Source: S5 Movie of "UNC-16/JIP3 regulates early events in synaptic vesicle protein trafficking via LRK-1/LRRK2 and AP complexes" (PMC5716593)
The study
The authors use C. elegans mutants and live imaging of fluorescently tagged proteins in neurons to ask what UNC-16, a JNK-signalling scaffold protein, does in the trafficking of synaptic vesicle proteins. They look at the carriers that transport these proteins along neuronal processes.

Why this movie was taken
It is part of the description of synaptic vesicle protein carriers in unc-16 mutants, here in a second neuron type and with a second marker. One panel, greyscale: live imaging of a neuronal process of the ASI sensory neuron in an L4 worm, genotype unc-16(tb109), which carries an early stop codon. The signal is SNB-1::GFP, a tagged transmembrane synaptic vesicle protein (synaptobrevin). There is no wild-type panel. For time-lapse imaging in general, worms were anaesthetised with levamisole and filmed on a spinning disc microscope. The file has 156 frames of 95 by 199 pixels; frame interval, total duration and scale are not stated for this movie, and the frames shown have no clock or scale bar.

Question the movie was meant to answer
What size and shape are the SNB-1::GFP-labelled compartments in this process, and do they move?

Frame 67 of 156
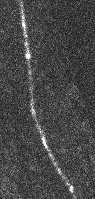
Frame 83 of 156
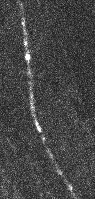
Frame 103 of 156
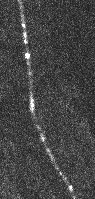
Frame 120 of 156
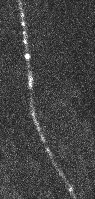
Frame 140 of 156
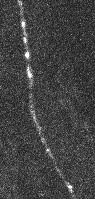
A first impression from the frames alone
Carrier may stretch and dim just after the bend, then draw together again. Seen: the carrier is compact up to about frame 103, becomes a streak roughly twice as long and patchier around frames 107 to 116, with its front ahead and signal lagging at the bend, and is compact and brighter again by 120. The notes explain the extra length by overlap with stationary haze. Overlap should only add signal, yet peak brightness appears to fall while the streak is long. Parked spots nearby stay bright, so focus alone is a weaker explanation. Inference: the front may be pulled ahead while the rear is held at the bend, followed by recoil, as expected of a deformable tubule. A vesicle convoy that spreads and regroups would look the same.

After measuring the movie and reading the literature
Carrier's apparent stretch is mostly background overlap
One long cargo carrier in a worm nerve process looks twice as long and dimmer just after a bend, but once the stationary glow at the bend is subtracted it is at most about 10-15% longer, so most of the effect is overlap with that glow.

A soft tubule pulled round a bend with its rear held should lengthen, dim and then recoil. The first reader suspected this of one long SNB-1 carrier in an unc-16 mutant, in frames 103-120. This is one carrier, one passage and one movie. The picture is as described, but most of it is not a change in the carrier.

A kymograph shows a band of nearly even width crossing the field, with stationary haze at the bend. Without correction, fitted length jumps from 12.2 to 21.9 px in frames 107-111 and returns to 10.4 px; raw peak falls from 779 to 606. The haze was present before the carrier arrived. After subtraction the lengths are 10.7, 11.7, 11.5 and 11.3 px, and front and rear edges both keep advancing. The test could have found a stretch: an injected doubling returned 22.0±1.0 px and a 20% stretch 13.5±0.6, against 12.0 in the data and 11.1±0.6 for none. A twofold stretch is therefore excluded.

The reader argued that overlap only adds signal, so it cannot explain falling brightness. But the carrier was brightest while lying on the haze, and dropped back on leaving it; a rigid simulated carrier shows the same fall.

A rigid carrier over constant haze is not the whole story, and this test came out partly against me. In 60 simulations per haze profile, none reaches the raw 21.9 px in frames 107-111, and spurious lengthening usually comes earlier. After subtraction the carrier is still about 2 SD longer and 2-2.6 SD dimmer than a rigid one there, and about 3.5 SD brighter at 117-121. Weak signal also trails behind it and fades. The haze itself fluctuates, which may be enough (inference, untested). Otherwise a 10-15% deformation, a slightly loosened convoy or a little shed cargo would fit. These cannot be separated here. A common focus change is unlikely, as parked spots show no matching dip.

Other movies do not settle it. S7 shows overlap inflation near bright stationary signal but is scattered, and S4 could not be fitted reliably. S3 and S6 were only viewed.

The paper calls the object a large tubular compartment and measures lengths only away from stationary particles, as does its 2024 follow-up. None of the nine figures opened follows one carrier's length over time. The movie gives no support for a held rear and recoil at the bend. Cause and membrane shape, tubule or convoy, are untested.

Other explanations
Twofold stretch and recoil (about 2%): needs subtracted L about 22 and amplitude ratio about 0.52; measured 12.0 and 0.89 with a working positive control.
Small real deformation, 10-15% longer and about 15% dimmer, or slight loosening of a convoy (about 13%): fits the 2 SD deviations in 107-111 and the half-maximum length of 14-15 px at 107-109. Same size as the spread between haze estimates; a tubule and a convoy cannot be told apart.
Cargo shed at the bend (about 8%): signal behind the carrier at arc 103-107 is 453 in frames 110-113, then 321 and 271, against 296-391 before. Transient, few pixels, and within haze fluctuation.
Focus change (about 2%): parked spots show no matching dip; a purely local focus change was not testable.

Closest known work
Nearest paper opened: PMC5716593 (source): same long carriers, measured away from stationary signal; no single-carrier length dynamics seen in passages read. Left as new: nothing established.
PMC11081264 (opened, passages): follow-up on lrk-1, AP-3 and SYD-2; says carriers leaving the cell body are tubular and uses the same non-overlap rule; its reference list includes motor-driven tubulation of giant liposomes. No stretch and recoil in those passages.
PMC7873188 (not opened, search result only): vesicle pausing at microtubule ends, relevant to pauses, not shape.
PMC4637876 (not opened, search result only): dynamic liposome-induced tubules in cultured cells, a different system.

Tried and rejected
Five moving haze estimates: four give L 10.2-12.5 in 103-116 bins except for small scatter; the after-only estimate gives 12.5, 11.7 (SD 4.9), 12.0, 14.4 and lacks valid haze ahead of the carrier. Late-before estimate: amplitude falls further, to 288 in 107-111 (370 before, 375 after), against my reading.
Frames 96-98: half-maximum length jumps to 15-17 px as the front edge moves from 110 to 101 px in one frame, and fits there scatter. Before the reader's window; may be haze or a small merging spot, unresolved.
Single-seed simulation first suggested that overlap alone gives the raw doubling; 60 seeds show it usually does not, so the claim was narrowed.
S4 and S7 carriers: S4 subtracted L ranges 2-21 px, unusable. S7 raw L 11.7-13.2 near bright stationary signal became 5.6-7.7 after subtraction, but one S7 bin went the other way (10.7 to 16.1). S6 ridge trace is partly off the neurite.

